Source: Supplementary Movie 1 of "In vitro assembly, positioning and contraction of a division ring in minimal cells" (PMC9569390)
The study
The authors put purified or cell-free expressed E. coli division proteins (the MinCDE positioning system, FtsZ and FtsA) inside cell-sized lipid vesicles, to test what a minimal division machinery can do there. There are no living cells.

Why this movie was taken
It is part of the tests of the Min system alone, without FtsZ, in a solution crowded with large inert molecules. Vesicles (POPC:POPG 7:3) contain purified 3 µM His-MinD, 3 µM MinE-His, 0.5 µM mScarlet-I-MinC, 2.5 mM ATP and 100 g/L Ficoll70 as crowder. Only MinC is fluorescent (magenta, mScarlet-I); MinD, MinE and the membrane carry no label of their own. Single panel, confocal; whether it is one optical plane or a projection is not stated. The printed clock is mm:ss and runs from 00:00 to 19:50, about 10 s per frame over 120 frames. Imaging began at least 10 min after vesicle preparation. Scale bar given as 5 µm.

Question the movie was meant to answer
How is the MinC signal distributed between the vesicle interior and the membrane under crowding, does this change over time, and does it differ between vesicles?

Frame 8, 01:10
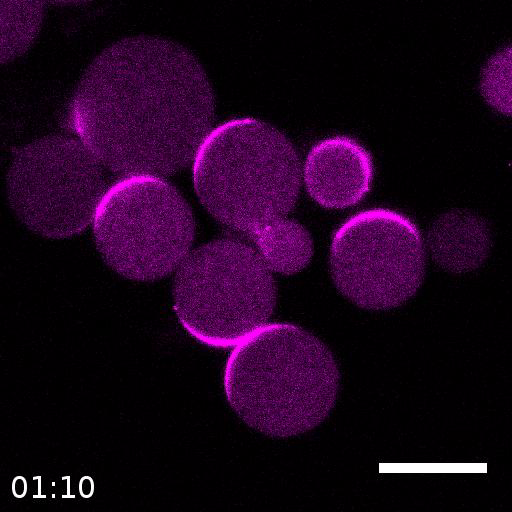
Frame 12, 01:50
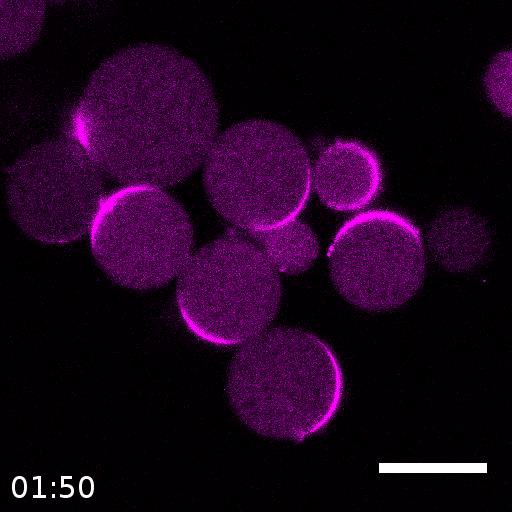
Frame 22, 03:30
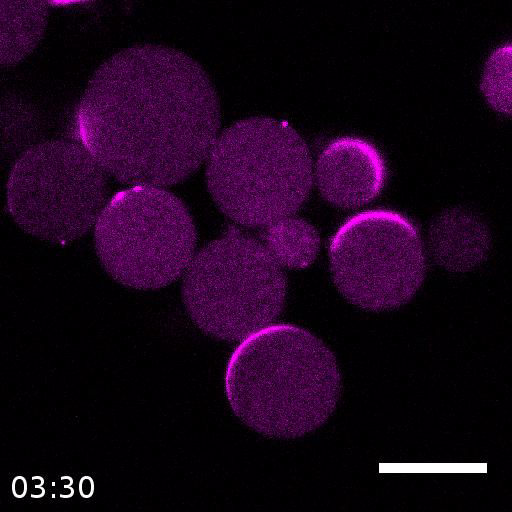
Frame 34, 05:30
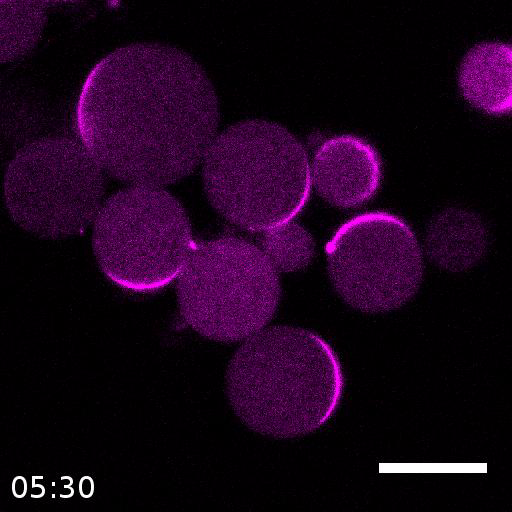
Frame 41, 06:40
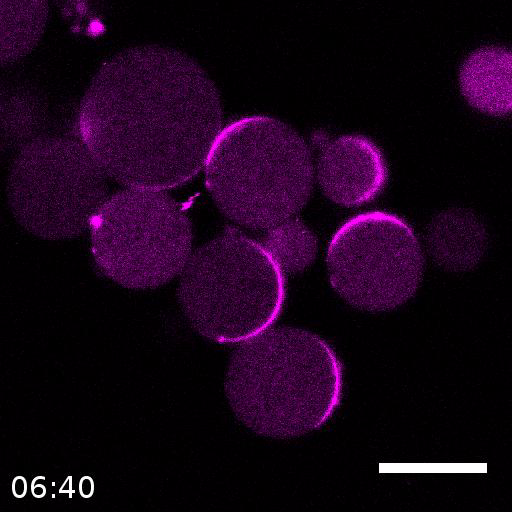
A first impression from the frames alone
A circling MinC patch reverses direction twice, while its circuit time is similar in the two later runs. Frames: the crescent creeps one way until about 01:50. After fading near 03:30-03:50 it runs the opposite way (04:30, 05:00, 06:10, 07:20, 08:30, 09:20). After fading at 10:10 it reforms and runs in the first sense until at least 16:30. In the middle run it returns to the same flank after about 240 s (04:30 to 08:30), close to the roughly 220 s of the later run. Inference: chemistry and geometry may set the speed while direction is redrawn whenever the patch is weak. A precessing path on the sphere could also look like reversal in one plane, particularly because the lumen changes little.

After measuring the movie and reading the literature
Circling protein patch turns back twice
In one of two steadily circling artificial vesicles in this movie, a bright patch of bacterial Min protein turned around twice in about 17 minutes; the authors already print this trace without comment, and another group described such reversals in 2019.

Min proteins inside a spherical vesicle can gather into one membrane patch that circles the surface. In Supplementary Movie 1, two of seven tracked vesicles have a patch that circles for most of the movie, and one of these two, the slow vesicle, reverses twice in the imaging plane. Its rim kymograph shows anticlockwise motion for a minute, a stall of about 150 s, and a dark gap at frames 23-24. From frame 25 the patch runs clockwise for about one and a half turns, turns at frames 64-66, and runs anticlockwise until about frame 100, when the vesicle leaves focus. Circuit times are about 255 and 216 s. The bottom vesicle circles one way throughout at 70-76 s, so this is no playback artefact.

The cause is untested. Three-dimensional tracking is needed and this single plane cannot give it.

The first reader proposed that direction is redrawn whenever the patch is weak. The counts are mixed. Two of three sustained dips are followed by a turn, and both turns lie near a dip, which favours the idea. The dip at frames 39-41 keeps its direction, and after the dip at 59-63 the patch resumes its old direction and turns back while bright. The strict rule fails; an association is not excluded.

I lean, weakly, to a path whose axis drifts on a sphere that has no preferred axis. A tilted orbit fits each run slightly better than a flat one, and a one-handed orbit in a slowly rotating frame fits frames 25-100 better than a fixed axis (rms 24 against 58 deg). Against it, that model does not predict when the patch dims, and it misses the stall. Wave drift, vesicle rolling and true reversal remain open. Lumen brightness does not decide between them.

Repetition is thin: of four other movies opened, one slow patch in Movie 5 drifts both ways, while travelling waves in two vesicles of Movie 4 keep one visible sense.

The case is not new. Fig. 1d of the source paper prints the kymograph of this vesicle, labelled B, with the turn in plain view, although the passages read in the text, supplement and reviews do not mention direction. Godino and colleagues in 2019 reported circling Min waves "that change directionality" in liposomes. What is left is a small timing detail from one vesicle: one of its two turns happened while the patch was bright, shortly after a dim phase.

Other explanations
1. Direction redrawn when the patch is weak (first reader), about 25%. For: 2 of 3 sustained dips are followed by a turn and 2 of 2 turns lie beside a dip; the first turn spans a dark gap. Against: the dip at frames 39-41 keeps its direction; after the dip at 59-63 the patch resumes its old direction and turns at 64-66 while bright; 0 of 5 one-frame dips turn. A strict rule fails (n=1 counterexample of each kind), but an association with dips is not excluded.
2. True reversal on the membrane with a near-constant axis (heading instability, or pinning at a neighbour contact), about 30%. For: the stall at frames 8-22 lies near the contact with the largest vesicle; the second turn is a smooth slowing and return. Against: the patch passes the same region in runs 2 and 3 without stopping. Not separable from the best explanation in one plane.
3. A different patch replaces the first one across the dark gap at frames 23-24, about 5%; it could explain only the first turn.
4. Playback, splice, aliasing or drift artefact, under 1%; excluded by the bottom vesicle in the same frames.
Lumen test for patch dissolution: not decisive. The swing between low-rim and high-rim frames is 2.4% in the slow vesicle, 2.4% in the pole-to-pole one, 1.2% in the fast circler and 41% in the pulsing one. The slow vesicle's lumen does correlate negatively with rim signal (rho -0.38, p=0.00009), which leans towards partial dissolution, but the bottom circler does so too (rho -0.33).

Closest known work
Nearest: PMC6823393 (Godino 2019, opened) states that some liposomes show "circling waves that change directionality" (Fig. 4b kymograph, its Movie 6; described from its text, figure not viewed). Same: Min circling in a lipid vesicle reversing in a rim kymograph. Differs: cell-free expressed MinDE with eGFP-MinC; here purified proteins with crowder, and two turns in one vesicle. What is left: only the frame-by-frame timing of patch strength and turn, in one vesicle.
PMC9569390 (source, opened): plots this very case, unremarked.
PMC9177070 (Takada 2022, opened, keyword passages): mode selection and transitions in artificial cells; no reversal found there.
PMC6667215 (Kohyama 2019, opened, keyword passages): travelling and pole-to-pole waves in droplets; no reversal found there.
PMC5217063 (Caspi and Dekker 2016, opened, keyword passages): rotating spirals in chambers; no handedness switch found there.
Litschel 2018 (vesicle circling) was not found by search and was not read.

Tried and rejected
Playback or splice artefact: rejected (bottom vesicle). Strict rule that every weak phase redraws direction: rejected (dip at frames 39-41 without a turn); a looser association stays open (2 of 3 sustained dips). Lumen as a test of patch dissolution: not discriminating. One fixed tilted axis over frames 25-100: fails (rms 58 deg). Slowly rotating axis: fits angle, fails to predict amplitude. Automatic sense of rotation in the 20 s/frame movies: too few valid steps for most vesicles. The bottom vesicle's per-frame unwrapped angle slips at frames 77-79; the windowed harmonic was used instead.

